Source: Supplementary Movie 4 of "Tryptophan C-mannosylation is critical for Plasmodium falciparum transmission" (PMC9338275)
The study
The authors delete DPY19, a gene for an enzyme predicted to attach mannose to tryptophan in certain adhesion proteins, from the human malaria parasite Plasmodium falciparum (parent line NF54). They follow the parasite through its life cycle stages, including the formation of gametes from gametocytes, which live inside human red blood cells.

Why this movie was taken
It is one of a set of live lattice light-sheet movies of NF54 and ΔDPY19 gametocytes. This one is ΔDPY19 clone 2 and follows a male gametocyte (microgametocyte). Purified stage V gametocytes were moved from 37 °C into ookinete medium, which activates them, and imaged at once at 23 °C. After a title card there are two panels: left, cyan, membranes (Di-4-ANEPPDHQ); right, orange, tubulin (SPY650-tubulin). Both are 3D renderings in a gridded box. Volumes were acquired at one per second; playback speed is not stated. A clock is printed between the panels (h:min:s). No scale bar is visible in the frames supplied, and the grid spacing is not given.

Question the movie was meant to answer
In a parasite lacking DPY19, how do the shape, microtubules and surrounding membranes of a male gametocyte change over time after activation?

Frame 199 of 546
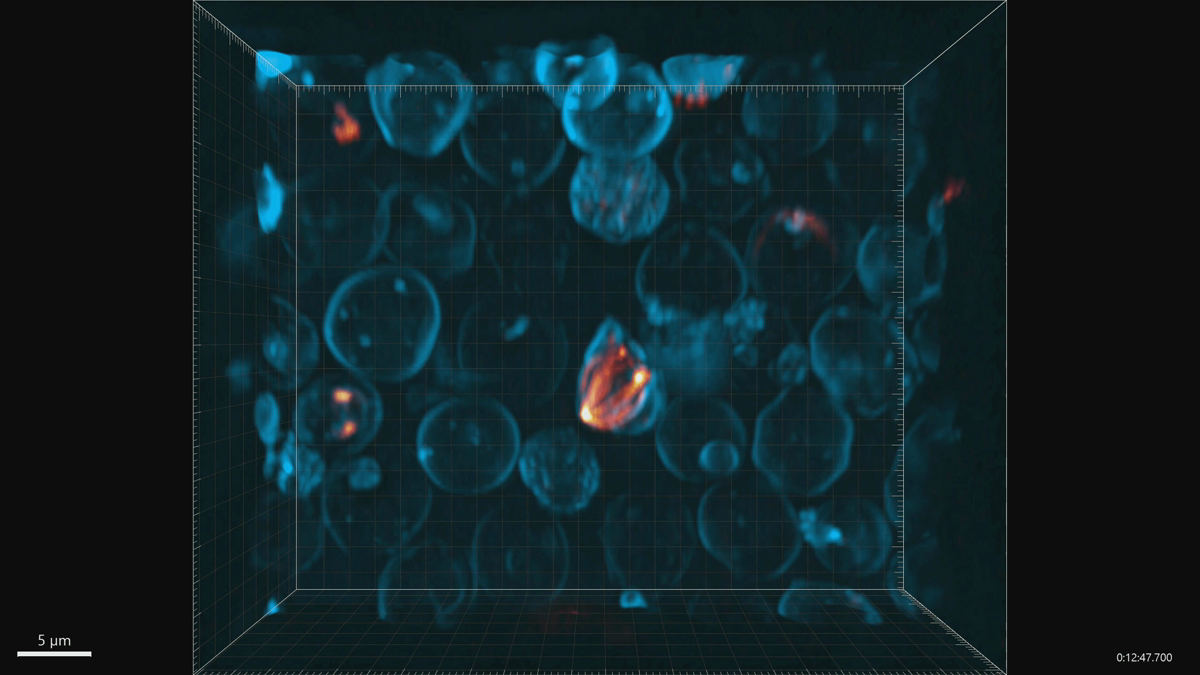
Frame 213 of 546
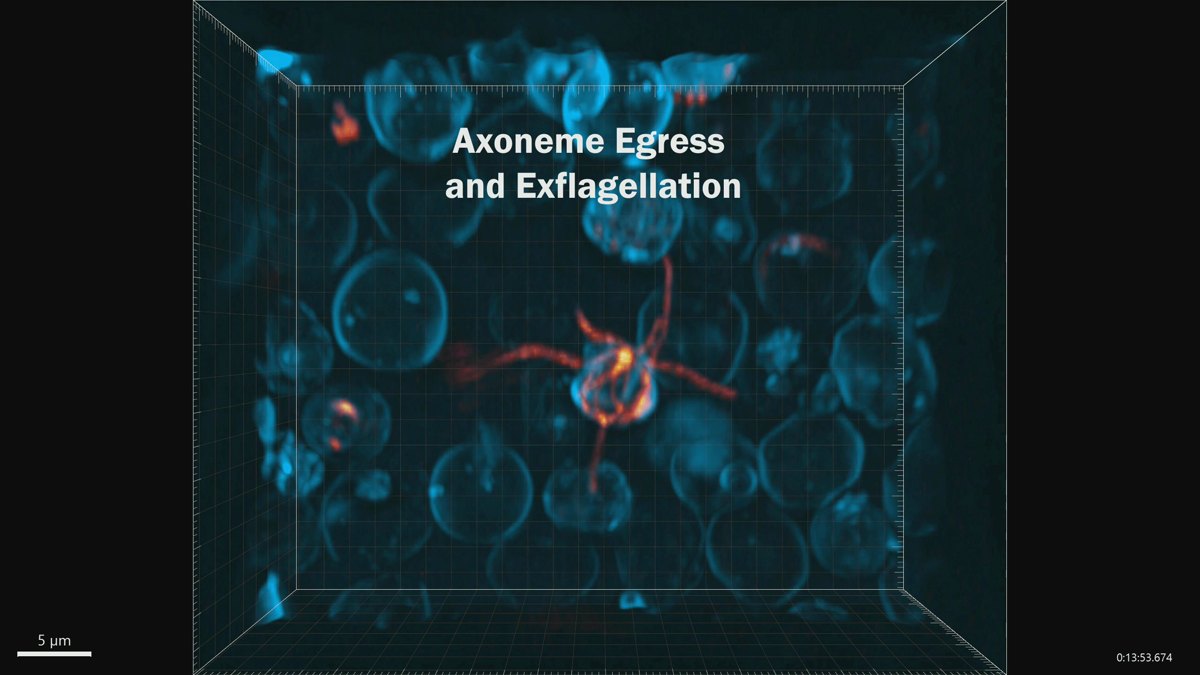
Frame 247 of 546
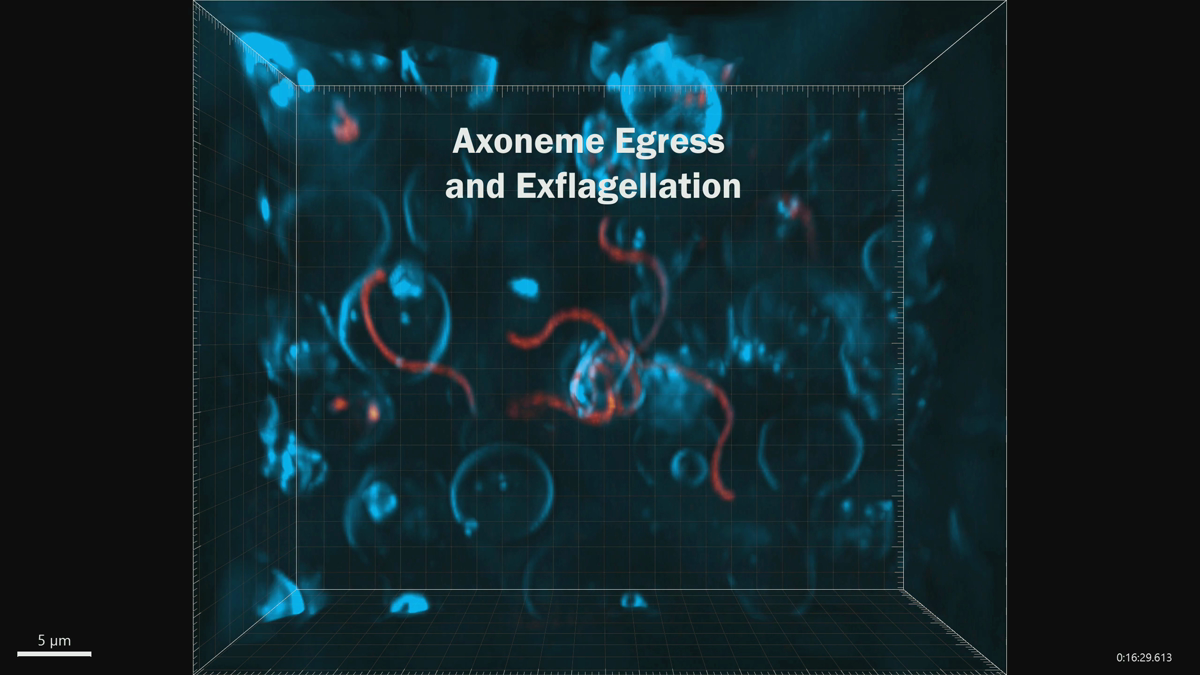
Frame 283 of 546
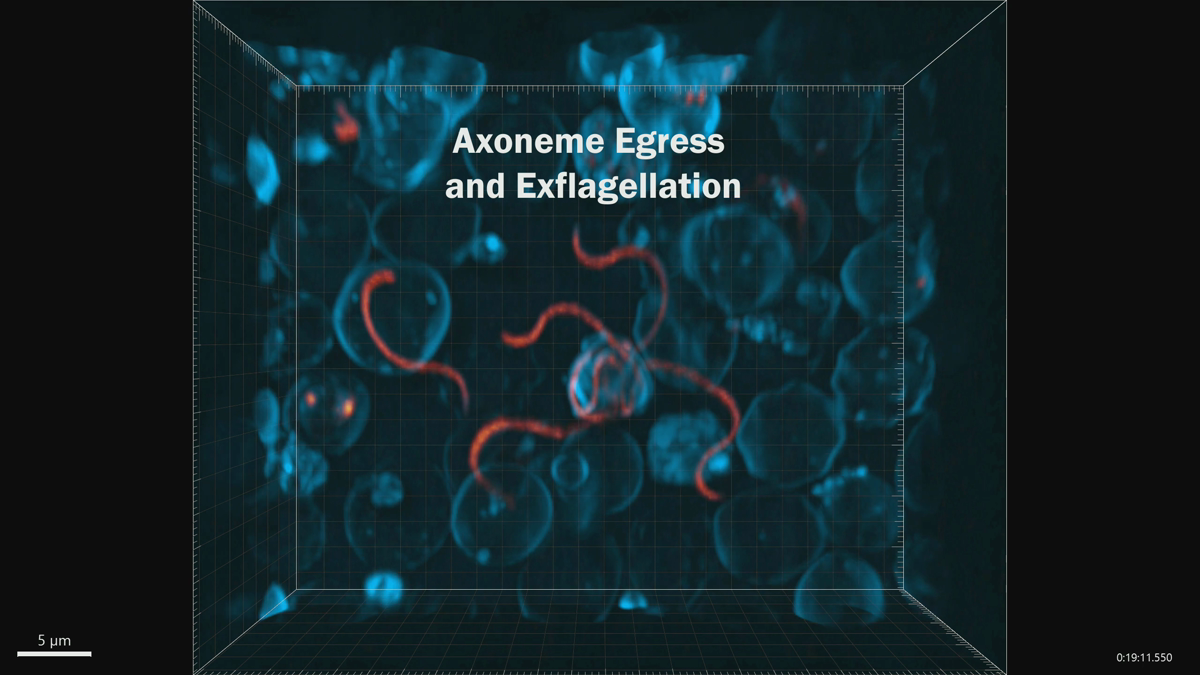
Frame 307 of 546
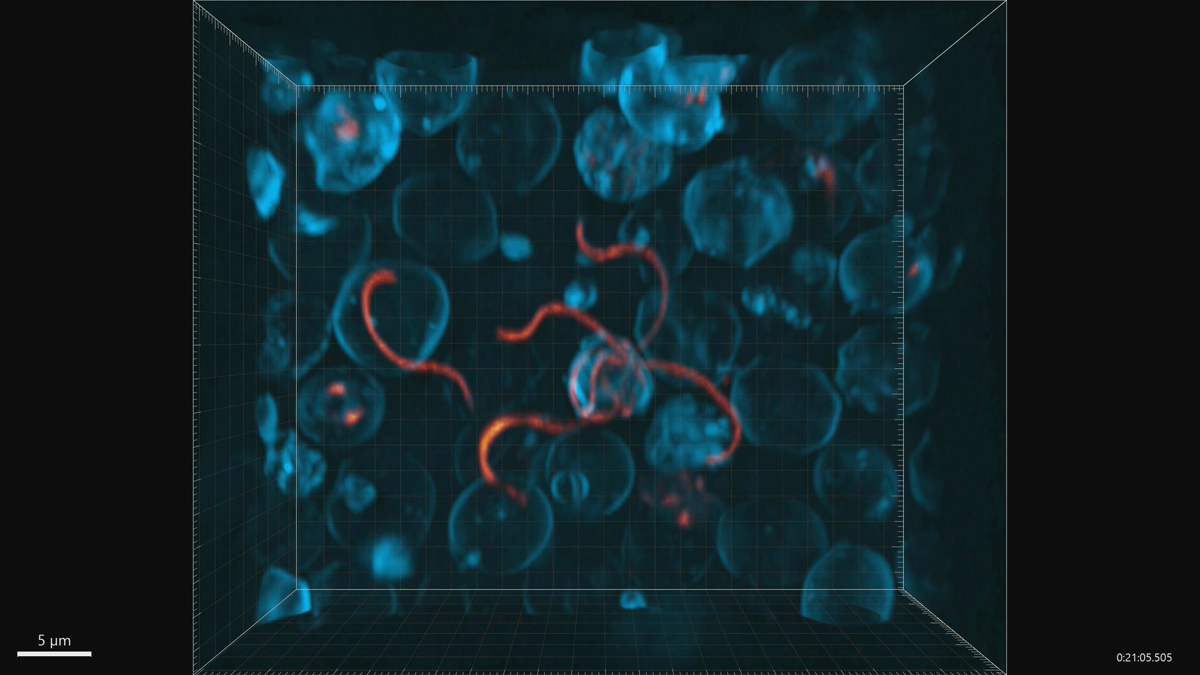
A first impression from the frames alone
The smaller lobe is no longer seen as a separate lobe once flagella emerge, which tests the no-egress reading. Seen: from 0:00 to about 12:47 Di-4-ANEPPDHQ shows a two-lobed cell. By 13:53 to 14:11, and through to 24:53, the body is one round outline about 6 µm across with bright inner bands and no distinct side lobe. The notes explain this as overlap after rotation, but the tethered body hardly turns for over 10 minutes and the lobe never comes back into view. Inference: the host remnant may have collapsed or lysed onto the parasite during the roughly 30 s burst. Host integrity would then have been lost without the parasite shedding its membrane. This differs from intact membranes pierced by axonemes, and the closed outline alone can't tell the two apart.

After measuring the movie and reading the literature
Lost side lobe may only be hidden
In the one mutant malaria cell filmed, the side bulge thought to be leftover red blood cell starts going out of view before the male gametes burst out, and the cell then stays almost still in one viewing angle, so the movie cannot show whether the red cell collapsed.

The test that would decide this question, re-rotating the original volumes or following a host-cell marker, cannot be run here. What follows rests on 1 of 1 cell in one rendered view.

When a male malaria gametocyte fires its gametes, it has usually left or partly unwrapped its red blood cell. The authors use this movie to argue that without DPY19 gametes can burst out while the parasite body stays inside. The first reader noticed that a side lobe, presumed leftover host cell, is gone once flagella appear, and suggested host collapse.

The disappearance is real as a picture. The cell is two-lobed until about 12:50 and a single rounded outline from 13:30, also in the membrane-only panel. The outline shrinks from 35.2 to 27.2 µm² in 30 s while a neighbouring red cell does not.

Hidden or lost? Three results favour hidden. Area beside the axoneme coil falls from 13 to 4 µm² between 11:54 and 13:24, before clear flagella, though not smoothly and partly because the coil spreads. Afterwards the picture is nearly frozen (similarity 0.98 over five frames), so ten minutes without a lobe is one observation and not ten. An inner membrane band stays about 2 µm inside the right rim to the end.

Several results go the other way. The final outline is smaller than every accepted earlier view. Picture similarity at 202-207 is no lower than in ordinary earlier movement, and the low 207-208 step could reflect shape change. The inner band is dimmer than the old septum, was not traceable through 202-207, and tubulin overlaps the compartment beside it in many later frames. The final outline also matches the big lobe alone, so size cannot decide.

The shrinkage coincides with loss of a pointed membrane tent and a parallel drop in tubulin extent. I infer relaxation as axonemes leave; loss of host volume could add to it.

The paper prints the sequence in Fig. 4c without comment on the lobe and states, also to a sceptical reviewer, that exflagellation came from completely within the erythrocyte. Its dye marks all membranes, so this movie tests neither host integrity nor collapse. It is one of four such events counted; 0 of 4 other movies opened shows another. In P. berghei, a red cell can be pored, apparently emptied, and crossed by a flagellum, so host lysis would be unsurprising.

Verdict: observation partly confirmed; collapse neither shown nor excluded. A hidden lobe is likelier (about 50%) than collapse (about 30%).

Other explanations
1. Host remnant collapsed or lysed onto the parasite around the burst (first reader), about 30%. For: outline falls 13% in one 6-s step and 23% in 30 s while a neighbouring red cell is stable; smaller than any earlier accepted view; no lobe later; septum continuity across the burst not shown. Against: exposed lobe area was falling before clear flagella; a compartment-like inner band is present afterwards; the later absence is one repeated view. No volume or host marker tests it.
2. Partial egress or unwrapping missed, about 10%. For: in NF54 movie 2 the host remnant reorganises at exflagellation. Against: no loose ghost is seen beside this body; the hazy cyan cell on the right was already separate at frame 179 while the lobe was distinct.
3. The lobe was not host cell, about 10%. For: the dye marks all membranes and tubulin dots appear in the lobe in frames 47-140. Against: axonemes stay in the big lobe.
4. Zoom, bleaching or channel overlap: mostly excluded for the outline change by the stable control cell and the membrane-only panel.

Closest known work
Nearest: PMC9338275 (source, opened): same cell, same no-egress reading, no comment on lobe loss. Left as new: only the remark that the lobe leaves view before clear flagella and that the movie cannot tell a hidden lobe from a collapsed one.
PMC5824807 (opened, passages): wild-type P. berghei egress through swelling, vacuole rupture, a single stable red-cell pore, then vesiculation; a single flagellum can exit through the pore and host cytoplasm appears digested or leaked. Same idea of lost host integrity with membrane still present; differs in species, wild type and use of a host marker.
PMC8853644 (opened, passages): live wild-type P. falciparum with tubulin and WGA; egress through a single red-cell pore; not a no-egress mutant.
PMC5104695 (opened, passages): MTRAP knockout males form motile flagella bundles trapped in an unbroken vacuole membrane; same pathway, stronger block.

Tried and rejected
First outline pass used wrong centres for early frames; redone, with septum-following traces excluded. First split-panel crop missed the cell; redone. Profile line for frame 125 missed the cell, not used. Integrated cyan intensity was not used as membrane amount: rendering mode unknown, bright passing cells and tubulin overlap contaminate it; its fall (449 at frame 207 to 336 at 213, then 319-388) is compatible with loss or overlap. First kymograph run returned nothing; a lighter version worked. Movie 5 outlines leak into neighbours in some frames and are not used as a control. Searches for exflagellation within an intact host found no direct match. My earlier draft treated low picture similarity as proof of turning and the inner band as the old septum; both are now marked as inference.

